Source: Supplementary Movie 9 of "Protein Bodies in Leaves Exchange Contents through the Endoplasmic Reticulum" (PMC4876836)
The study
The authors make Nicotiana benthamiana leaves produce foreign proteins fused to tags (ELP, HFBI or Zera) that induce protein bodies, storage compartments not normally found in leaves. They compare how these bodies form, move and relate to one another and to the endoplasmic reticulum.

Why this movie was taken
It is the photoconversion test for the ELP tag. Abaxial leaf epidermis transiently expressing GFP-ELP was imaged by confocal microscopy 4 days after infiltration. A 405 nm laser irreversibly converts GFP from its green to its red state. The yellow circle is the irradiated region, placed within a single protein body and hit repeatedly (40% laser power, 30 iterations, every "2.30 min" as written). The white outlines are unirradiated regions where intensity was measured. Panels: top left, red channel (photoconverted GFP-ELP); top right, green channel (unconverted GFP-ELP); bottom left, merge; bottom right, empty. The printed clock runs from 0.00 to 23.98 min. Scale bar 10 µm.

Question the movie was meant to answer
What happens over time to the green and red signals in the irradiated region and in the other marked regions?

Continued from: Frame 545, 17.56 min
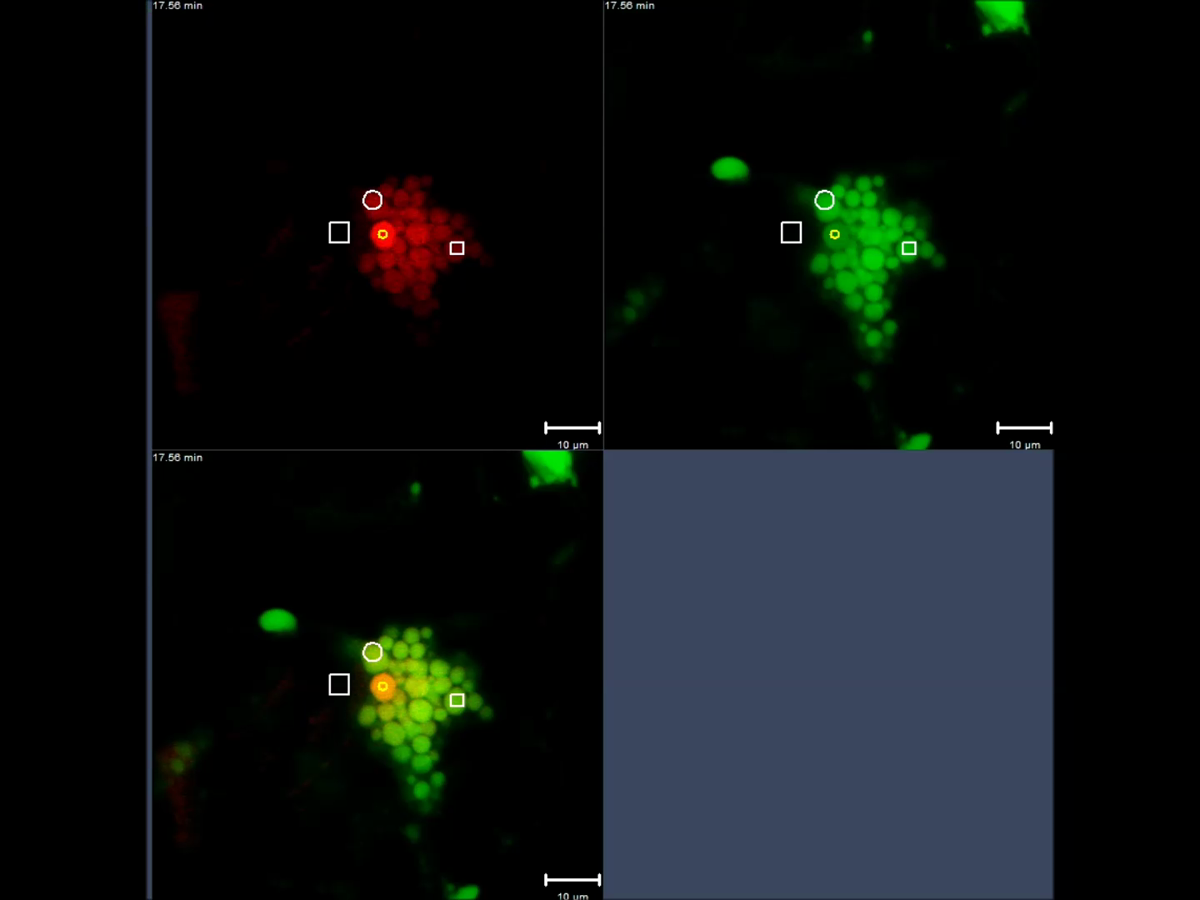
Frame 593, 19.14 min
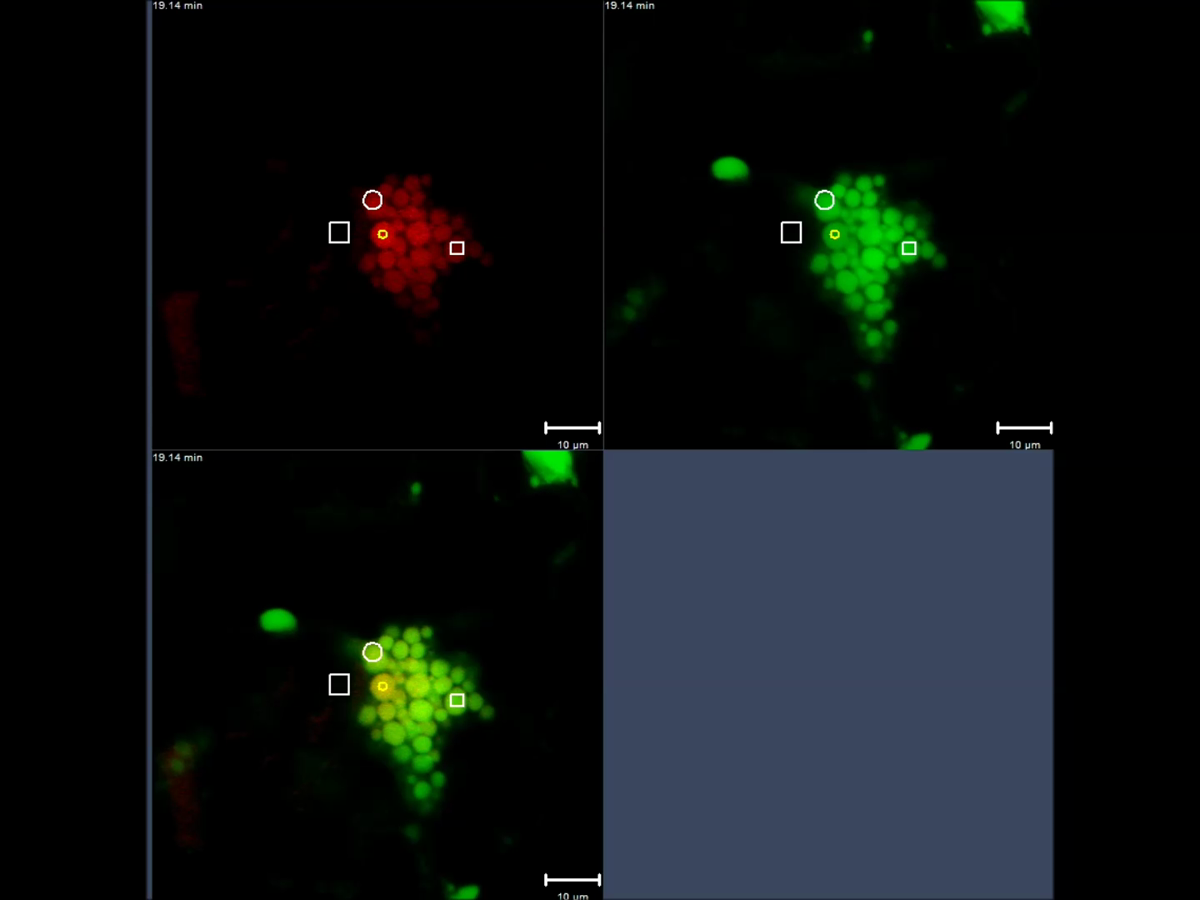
The irradiated body loses much of its converted GFP-ELP signal after the eighth treatment: from just after 17.56 to 19.14 min it falls by nearly a third, from far above its neighbours to only modestly brighter than the richest of them. The surrounding bodies fade by about 10–15%. Uniform bleaching should dim the whole cluster by a similar fraction, so the target loses something extra.

The target's unconverted signal recovers clearly over the same time, though it stays below its neighbours'. This fits slow two-way exchange, probably through ER. Converted protein shared among dozens of bodies would raise each only slightly, and bleaching could hide that gain. The separate oval body gains a trace more converted signal during this pause, as slow distribution would predict.

The focal plane also shifts more here than in earlier pauses. The irregular central mass resolves into a round body, and bodies at the cluster's far edge come up, with no sideways movement. Light from other bodies overlapping the target could therefore contribute to both of its trends. Coalescence of droplets in the centre is possible but cannot be told from this change of plane.

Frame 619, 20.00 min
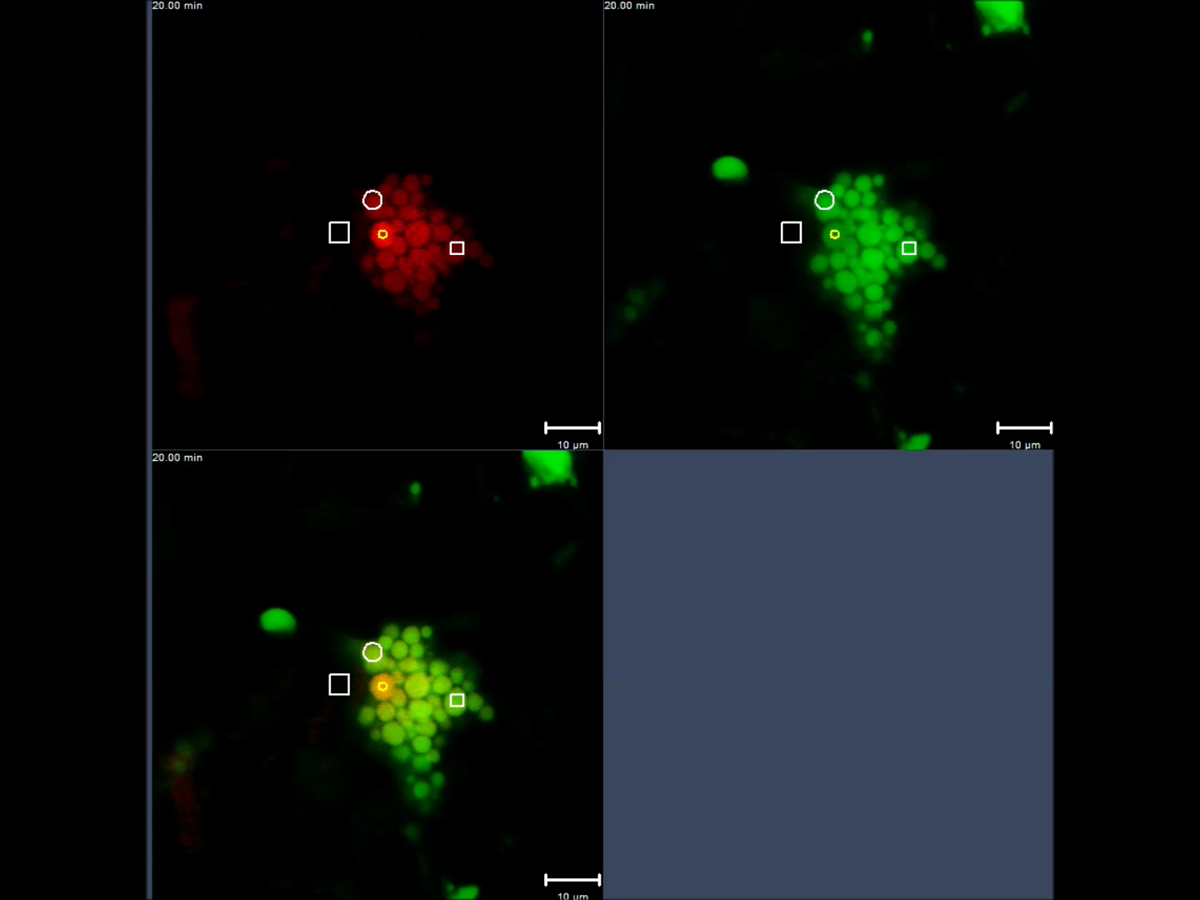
The irradiated body regains converted GFP-ELP in a ninth pulse, which shows that it still holds convertible protein. Until clock 19.87 min, when a mark beside the clock probably flags the laser, it keeps fading to the level of its richest neighbours. By 20.00 min it is clearly the brightest again, its merged signal swings back toward the converted form, and its unconverted signal drops further below its neighbours'. The fresh drop fits use of unconverted protein that entered during the pause, probably through ER, but a leftover pool or molecules returning from a dark state could supply it too.

Most surrounding bodies, which were fading before, brighten in the same step, most clearly near the target, while the wall-like background does not. Their unconverted signal dips again in this first image, so some stray 405 nm light reaches them. Stray-light conversion explains their gain simply, though rapid transfer during irradiation remains possible.

The bodies hold their positions side by side, but the focal plane continues to drift: the round central body and small bodies beside the target stand out more clearly while other parts of the cluster dim.

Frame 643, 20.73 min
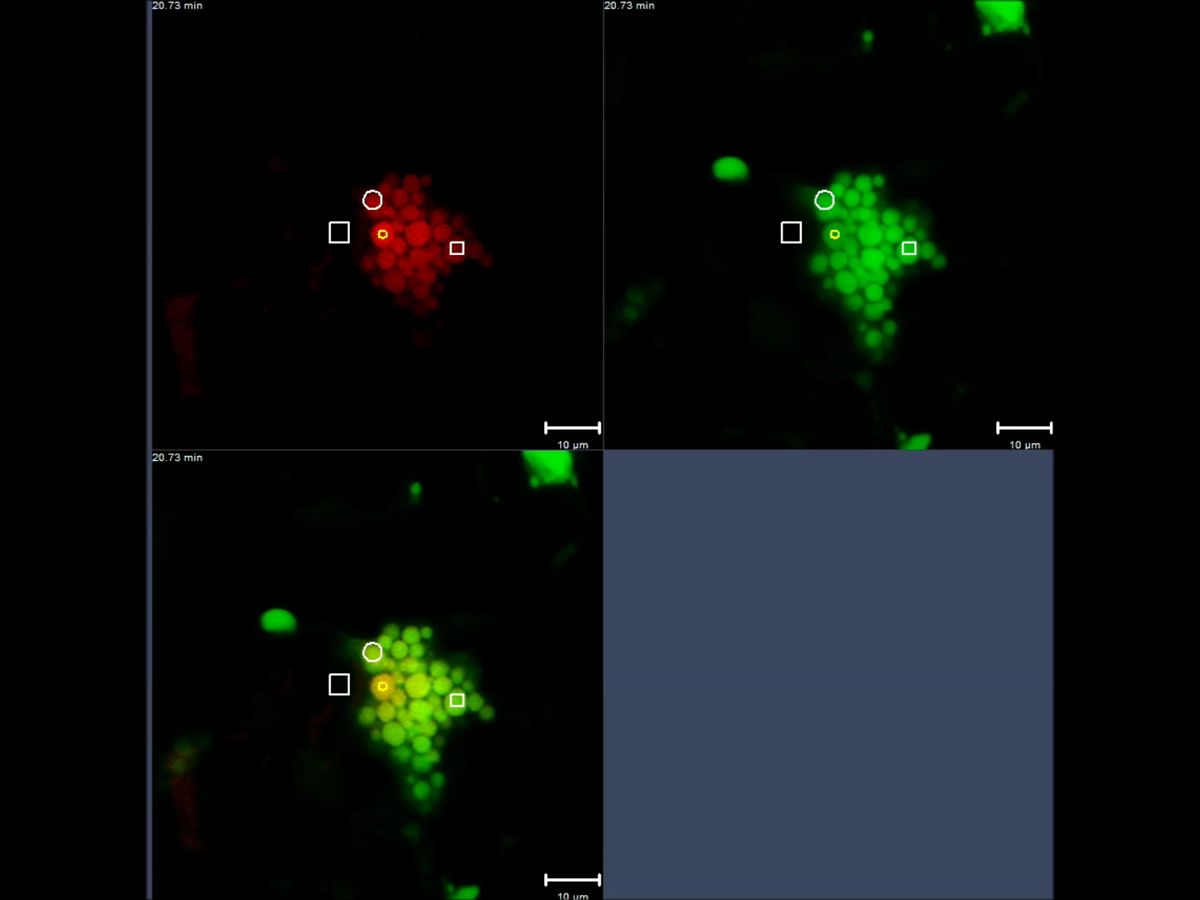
The irradiated body again loses converted GFP-ELP faster than its neighbours, soon after its ninth pulse. It peaks at clock 20.12 min and by 20.73 min has fallen by over a tenth, to only modestly above the large central body, and its merged signal shifts back toward the unconverted form. The surrounding bodies complete their step by 20.12 min and then mostly hold or fade by a few per cent.

The target's unconverted signal rises by about a tenth while its converted signal falls. Imaging-induced bleaching alone would not do that, and would dim converted protein in the neighbours by a similar fraction. Slow exchange with other bodies, probably through shared ER, fits both trends. So would a focal plane that is leaving the target and picking up more light from unconverted protein around it, because the target's cross-section is smaller than early in the movie. The fresh drop in each treatment followed by recovery shows, however, that drift is not the whole story.

This loss is faster than in the first pause, when the signal was below the display limit and declined only slowly, so a constant exchange rate does not explain the whole movie. No bodies visibly fuse.

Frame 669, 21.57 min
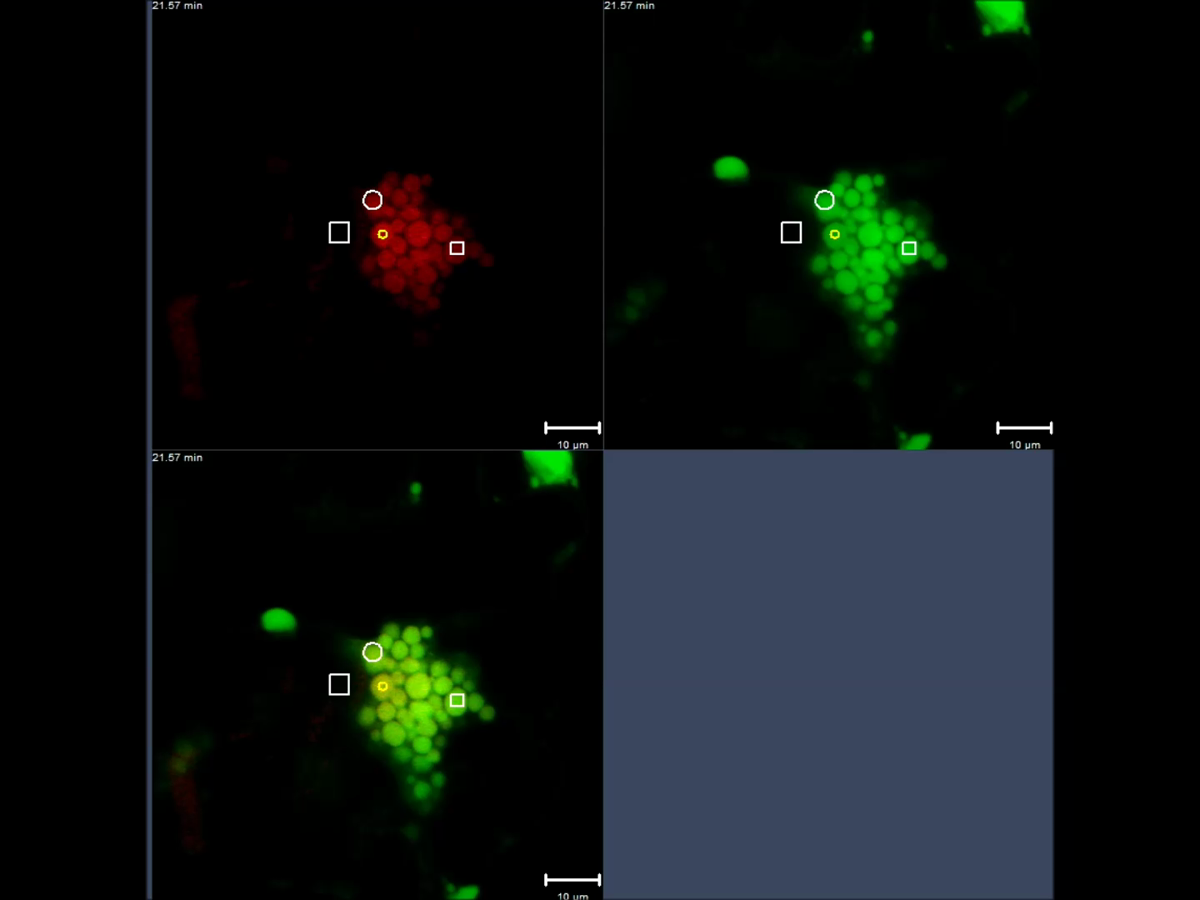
The irradiated body keeps losing converted GFP-ELP signal, until it is no longer above its richest neighbour. It is slightly brighter than the large central body at clock 20.73 min, about level by roughly 21.1 min, and a little dimmer by 21.57 min. It loses about a fifth of its converted signal, against roughly a tenth or less in most neighbours. Its merged signal shifts further toward the unconverted form.

Its unconverted signal continues to recover, but only slightly, and stays well below its neighbours'. Balanced exchange through shared ER should replace departing converted molecules with unconverted ones, and the modest rise supports some replacement. The body nevertheless seems to hold less fluorescent GFP-ELP overall than its neighbours. Repeated irradiation may have destroyed some fluorophores, and the plane now cuts a smaller part of this body, so its dim total is not purely a loss of protein. Export with incomplete refilling remains possible, since a small gain spread among many bodies would be hard to see. No body visibly fuses.

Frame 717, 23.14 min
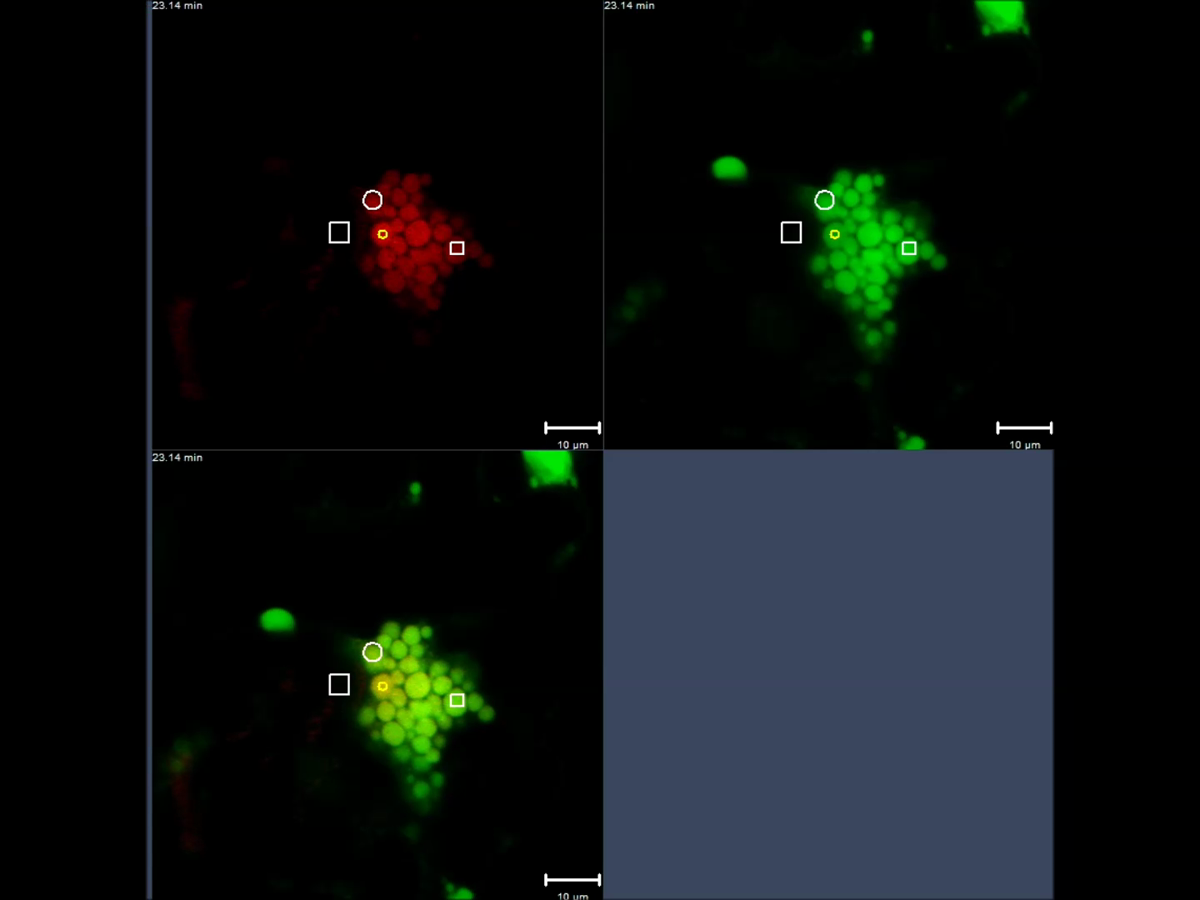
The irradiated body gains converted GFP-ELP in a tenth pulse about as large as the previous one, but from a lower starting level, and it fades quickly. Until clock 22.29 min, when a mark beside the clock probably flags the laser, the target and its neighbours fade together, the target slightly more. By 22.54 min the target is again the brightest body, only modestly above the large central one. By 23.14 min it has fallen just below that neighbour.

Most surrounding bodies brighten in the same step and then hold or fade slightly, while the wall-like background does not rise. This again fits stray-light conversion or very rapid transfer, without a continued gain as the target fades.

The target's unconverted signal drops with the laser and then recovers by about a tenth, though it remains well below its neighbours'. It had returned to nearly the same level before this treatment as before the last two, so its convertible pool is being refilled about as fast as the laser uses it, probably through ER, with molecules leaving a dark state or out-of-focus neighbours contributing. The bodies remain separate.

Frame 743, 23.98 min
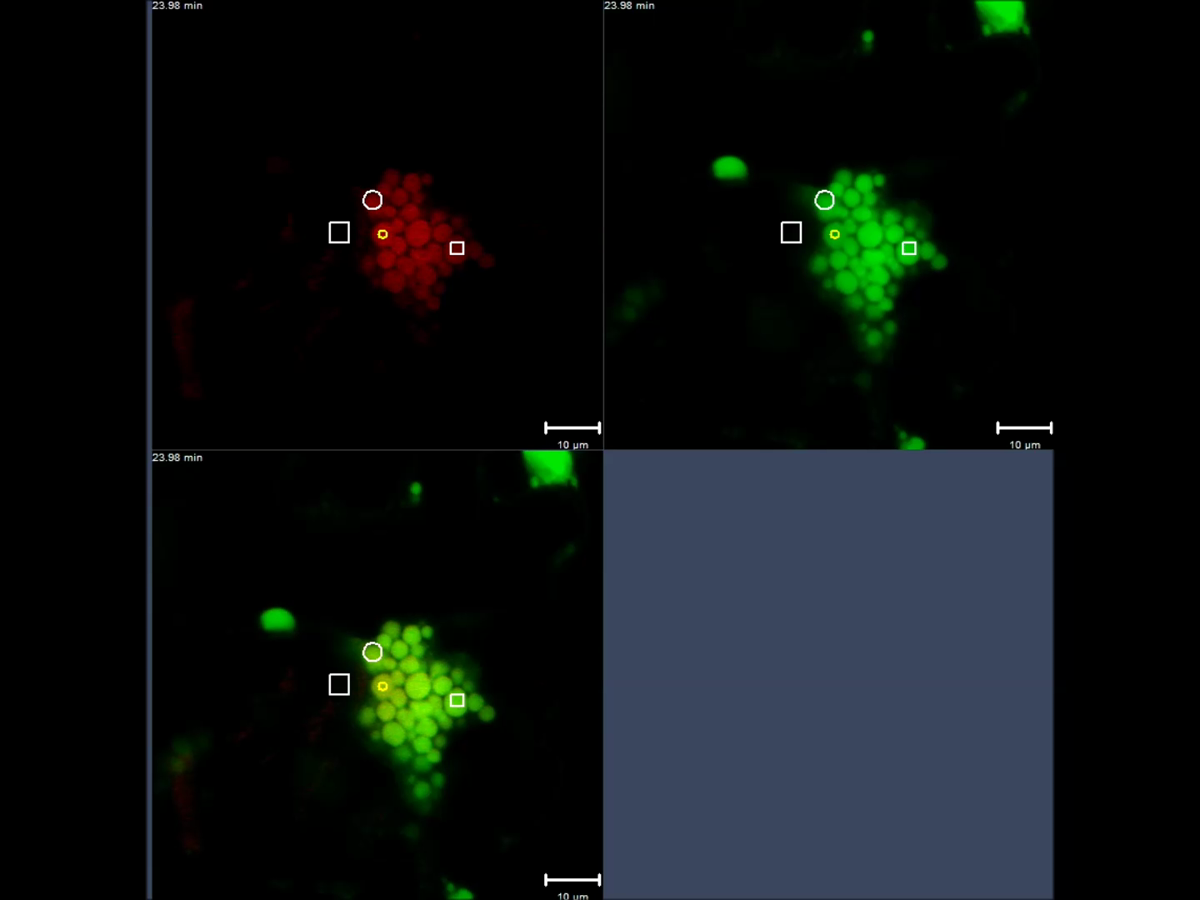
The irradiated body ends the movie with converted GFP-ELP fading alongside its neighbours, without another conversion pulse. Between clock 23.14 and 23.98 min it stays slightly below the large central body; both lose about a sixth of their converted signal, and other bodies fade by roughly a tenth or a little more. A loss this widely shared is probably bleaching during imaging, or focal drift. The target's unconverted signal rises marginally and stays well below its neighbours', so a little inflow, earlier fluorophore damage and a smaller cross-section could all contribute to its final state.

Over the whole movie, converted protein has appeared in most of the cluster, with little by the tip and a faint trace in the separate oval body. That trace built up gradually over the last 10 minutes without steps at the laser, which favours slow passage through ER. Stray 405 nm light reaches much of the cluster and could explain some of the prompt gains there, so the size of the transferred share remains open. Irradiating a spot just outside the bodies would help separate the two. Mixing within the target is the firmer result, and no visible fusion carried protein between bodies.

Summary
The leaf cell stores GFP-ELP in crowded protein bodies, probably linked by ER too faint to see here. At 0 min none carries detectable converted protein. By 0.61 min a spot conversion has filled its whole target body, so molecules probably mix freely inside it; earlier bleaching work also found very mobile contents [PMC3224952].

Ten treatments, about 2.4 min apart and flagged by marks beside the clock, raise converted protein stepwise in most of the cluster. Each step begins in the next image, about 7 s later, and is complete within about 15 s, with no longer lag. The neighbours then mostly hold or fade by 10–20%.

The target stays far richest until about 17.5 min, then falls to the level of its large neighbour. The focal plane drifts, most clearly after 13 min: with no sideways shift, the target's visible width shrinks from about 5.5 to 4.5 µm and other bodies come into view.

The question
In the irradiated region the converted signal jumps to the display limit by the second treatment and later falls in each pause. Its unconverted signal drops at every treatment and partly recovers in every pause; it is lowest just after 10 min, at a little over half the start, and ends at about three quarters. The marked neighbour gains converted GFP-ELP stepwise and keeps over 80% of its unconverted signal. The far-edge region gains somewhat less, helped by bodies coming into focus. The region outside stays dark.

Loss of converted and return of unconverted protein in the target fit exchange through ER, as do reports that bleached GFP-ELP bodies refill within about 5 min [PMC3224952] and that converted ELP fusions pass between bodies through the ER [PMC5425386]. Dark-state recovery, stray light and focal drift also contribute, so this movie alone does not prove the route.

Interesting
First, unconverted signal throughout the cluster dips 6–10% in the first image after each treatment, less with distance, then mostly recovers. GFP can enter such reversible dark states [PMC4169462], so stray 405 nm light probably reaches these bodies. In the companion Zera-GFP test, nearby bodies dim by about 15% yet gain almost no converted signal. That favours real transfer of GFP-ELP, although the laser doses differed. Repeating the test in fixed tissue, or beside the cluster, would settle it.

Second, the separate oval body, about 23 µm away, shows a trace of converted signal from about 14 min that grows without laser steps, while a bright group about 50 µm away stays blank. This could be slow arrival through ER. It is very faint, so more sensitive imaging is needed.

Third, the irregular central mass at 0 min appears as one large round body by 23.98 min. A changing focal plane explains this most simply; slow droplet coalescence is possible. Time-lapse z-stacks without 405 nm light would tell.

